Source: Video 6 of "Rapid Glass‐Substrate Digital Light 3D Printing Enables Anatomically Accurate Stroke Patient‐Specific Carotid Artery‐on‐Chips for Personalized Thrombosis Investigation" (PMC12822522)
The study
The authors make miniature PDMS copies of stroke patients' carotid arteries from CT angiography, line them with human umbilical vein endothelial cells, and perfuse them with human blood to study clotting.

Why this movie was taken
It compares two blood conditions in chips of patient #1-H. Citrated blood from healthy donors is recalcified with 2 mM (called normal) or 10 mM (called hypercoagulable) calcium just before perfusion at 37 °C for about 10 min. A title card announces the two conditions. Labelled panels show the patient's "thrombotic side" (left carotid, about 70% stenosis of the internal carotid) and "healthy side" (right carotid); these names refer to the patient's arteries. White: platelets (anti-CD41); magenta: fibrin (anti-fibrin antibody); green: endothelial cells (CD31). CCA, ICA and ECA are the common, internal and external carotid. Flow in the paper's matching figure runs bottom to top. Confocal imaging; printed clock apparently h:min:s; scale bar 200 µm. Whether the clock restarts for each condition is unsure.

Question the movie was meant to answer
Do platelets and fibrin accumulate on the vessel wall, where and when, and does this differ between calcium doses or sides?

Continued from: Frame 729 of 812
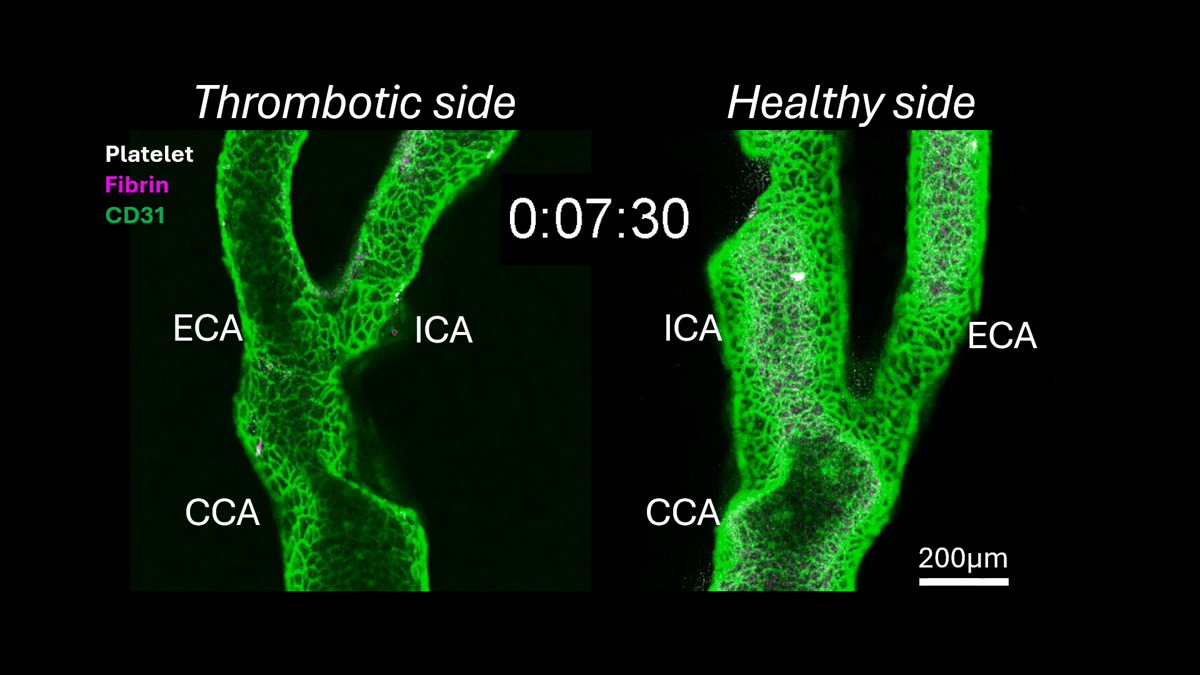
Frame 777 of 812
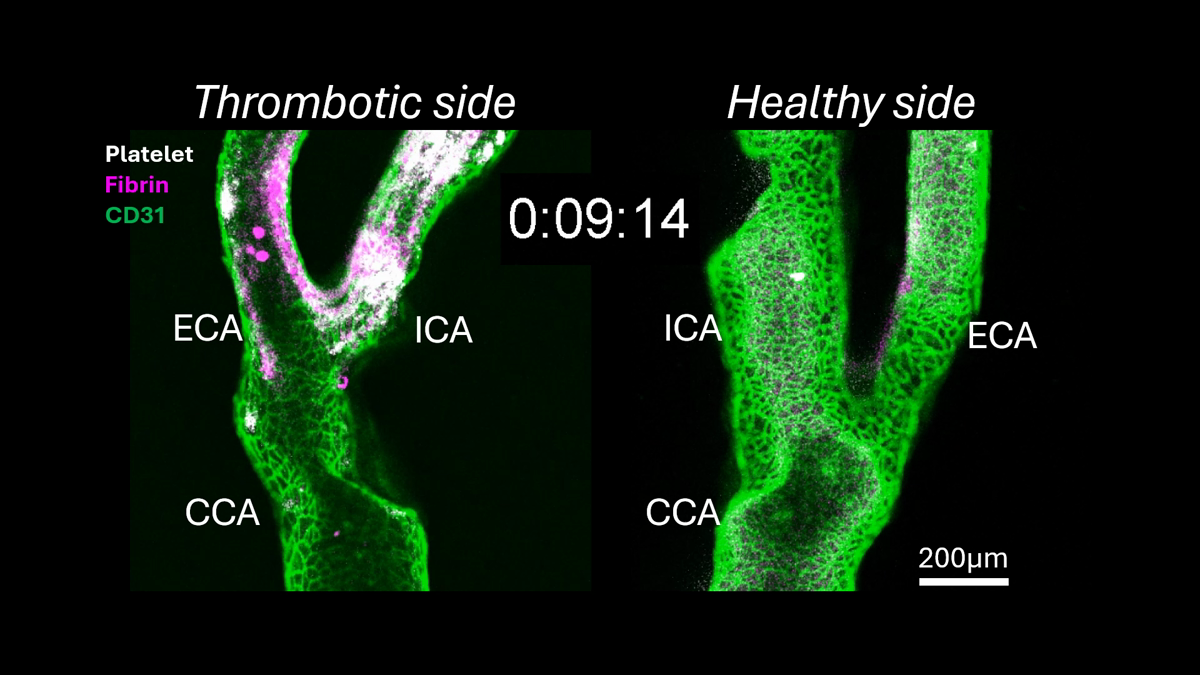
Thrombosis has passed from scattered deposits to rapid, self-amplifying growth on the thrombotic side. The flow divider gathers platelets and fibrin at 7:43, and by 7:49 a large CD41-positive mass sits just below it, spreading over the internal carotid's origin by 8:02. Between 8:15 and 8:22 about three quarters of the internal carotid's deposit is lost, probably by embolization, but platelets refill it by 9:14, now mixed with fibrin that may help anchor them. This lag-then-burst fits thrombin feedback on activated platelet membranes.

Composition differs by branch. Platelets dominate the internal carotid, as expected if shear there favours von Willebrand factor capture. In the external carotid, a fibrin band widens abruptly along the inner wall at 8:22, perhaps where slower flow retains thrombin, and platelets settle again on the outer wall from 8:35. Three round, fibrin-positive bodies about 25 µm wide also lodge there between 8:41 and 9:14. Flow was not measured.

The common carotid is mostly clear, but the CD31-poor spot on its outer wall now catches platelets, roughly fourfold more by 9:14 than at 8:22. Exposed matrix may matter once agonists are abundant. The fibrin clump below the branch has gone.

The healthy side responds later and more weakly: fibrin appears along its external carotid's inner edge from about 8:35, with platelets farther downstream.

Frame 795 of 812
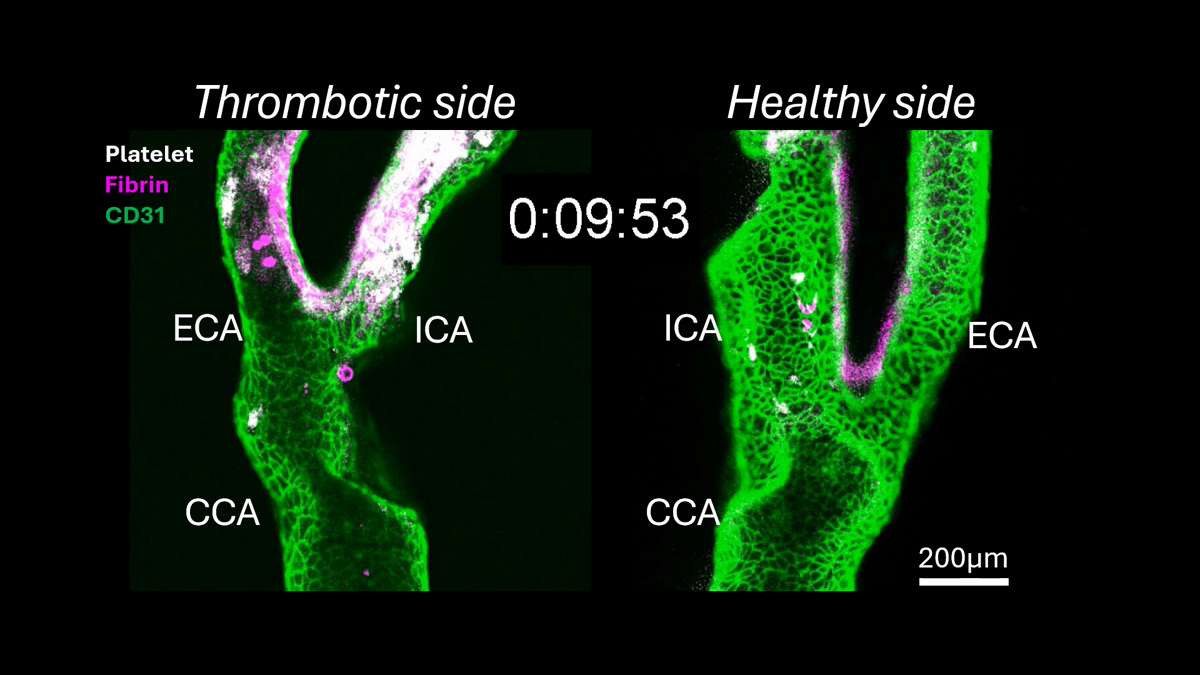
Thrombosis is now established on the thrombotic side and accelerating on the healthy side. In the thrombotic internal carotid, platelets pack into a denser mass from 9:14 to 9:53 while fibrin persists along its inner wall, so recruitment still slightly outpaces loss. The external carotid's outer-wall fibrin strand is gone by 9:21, while its inner-wall band and the three round fibrin bodies hold.

On the healthy side, fibrin spreads around the flow divider by 9:40, joined by platelets along the external carotid. That platelet band thins sharply by 9:53, suggesting weak attachment. The divider's fibrin fills the rim beyond the CD31 edge where CD41 speckle has been present since 0:00, so it may be coating bare wall; seepage beneath cells or a difference in depth remain possible.

Platelet speckle then falls steeply throughout the healthy vessel from 9:34 to 9:53, by about three quarters or more in the internal and common carotids and by half in the external. Compact platelet and fibrin clumps appear in the internal carotid at 9:53. Aggregation may be consuming single platelets, but slowed or diverted blood flow could also explain a loss this fast; the clumps' stability is untested.

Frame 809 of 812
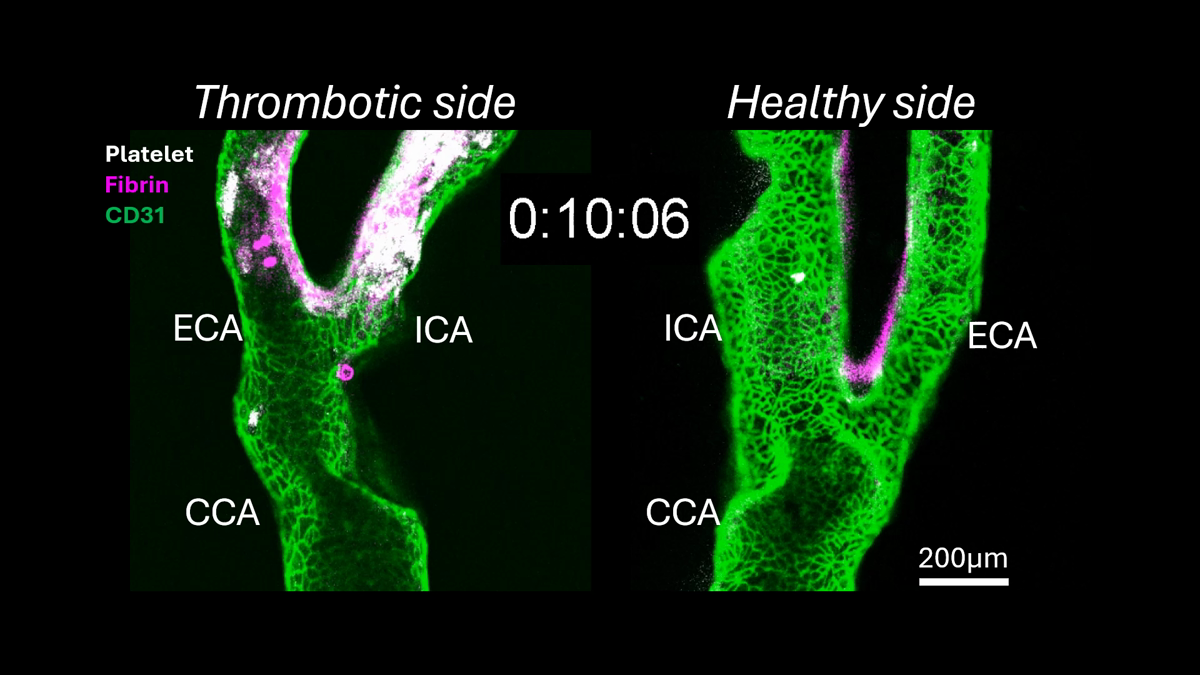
By the end of the 10 mM run, a thrombus persists on the thrombotic side, while the healthy side forms and sheds weaker deposits and its lining begins to fail. The stenosed internal carotid keeps its platelet mass and inner-wall fibrin through 10:06 with little further growth, and the external carotid's fibrin band holds; fibrin probably cross-links them.

On the healthy side, the platelet-fibrin clumps seen at 9:53 are gone by 10:00, so they were passing or weakly held. Platelet speckle stays far below its earlier level, with only a faint patch in the internal carotid. Fibrin intensifies at the flow divider and up the external carotid but thins on the internal carotid side, perhaps reflecting local thrombin retention.

The healthy external carotid's endothelium now opens a CD31-free hole, roughly 45 µm wide at 10:00 and about 75 µm at 10:06 as the border between two cells disappears. Contraction through thrombin's receptor PAR1 is a plausible cause; detachment by flow is another.

At the same time under 2 mM, both vessels were nearly clear, which fits citrate-limited calcium as a restraint. Yet recalcified blood left a quiescent fixed endothelium almost free of platelets for 15 minutes in other work (PMC4963439), so differences between the two linings could also contribute.

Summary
Endothelial restraint and citrate's grip on calcium together keep this blood fluid. Free calcium lets clotting enzymes assemble on membranes, and thrombin then recruits platelets and makes fibrin.

With 2 mM added calcium, both bifurcations stayed almost clear to about 10:06. Deposits were small, static or passing, apart from a platelet cluster that grew slowly in the healthy side's external carotid from 9:14, to about 300 µm².

With 10 mM, a thrombotic-side platelet aggregate grew and then vanished between 1:44 and 1:51. After 4:27, and especially by 7:30, platelets and fibrin gathered near the branch. Growth then accelerated, with abrupt partial loss at 8:22 and refilling by 9:14, as expected of thrombin feedback. By 10:06 platelets filled much of the visible internal carotid and fibrin banded the external carotid's inner wall. The common carotid stayed mostly clear, except for platelets at a small CD31-poor spot. The healthy side gained fibrin from about 8:35, lost most of its platelet speckle after 9:34, and opened a hole in its external carotid lining by 10:00. The main thrombus was followed for only about a minute after it stopped expanding, so its durability is unproven.

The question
Partly answered. Platelets and fibrin accumulate clearly at 10 mM, mainly at the flow divider and along both branches of the thrombotic side (frames 729–809). The healthy side responds later and less, chiefly with fibrin at the divider and along the external carotid's inner edge (762–809). At 2 mM there is little lasting deposition on either side (209 to just before the title card at 469), though the first minute is skipped.

The calcium difference is clear here. Its cause is less certain, because the cell networks show that the two runs used different linings, and the 10 mM one already held some deposits at zero. The side difference fits stenosis geometry, but flow, lining quality and replicates are not shown, and healthy-side divider fibrin lies beyond the CD31 edge.

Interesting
1. On both sides, deposits extend from the flow divider along the inner walls. On the healthy side, the fibrin fills a rim beyond the CD31 edge that carried CD41 speckle from time zero, and that rim was nearly absent in the 2 mM chip. An uncovered divider may therefore seed clotting, and flow may carry thrombin along the walls. Speckle beyond CD31 is not sufficient, because a similar rim at the internal carotid's shoulder gathered little fibrin. Confidence is moderate. Collagen and nuclear stains, CD31 z-stacks and flow simulation could test it.

2. After long quiet periods, both 10 mM vessels clot within roughly a minute of each other. Recalcified blood may be reaching its own clotting threshold, perhaps through contact activation in tubing, with geometry choosing the sites. In other work, blood with little contact-pathway inhibitor made fibrin on collagen after about 300 s of flow (PMC6064720). I am moderately confident. Holding blood for different times before perfusion, adding corn trypsin inhibitor and measuring inlet thrombin–antithrombin would separate blood age from wall effects.

3. Rounded fibrin objects lodge on the thrombotic side. A platelet-fibrin clump at the outer wall of the internal carotid's origin becomes a crescent from 8:48 and a closed ring, roughly 35 µm across, by 9:40, sliding about 25 µm downstream. Three filled bodies about 25 µm wide settle in the external carotid. Their movement argues against a firmly attached cell; fibrin-coated detached endothelial cells, bubbles or antibody aggregates are possible. Confidence is low. Nuclear and phosphatidylserine stains plus electron microscopy would help.

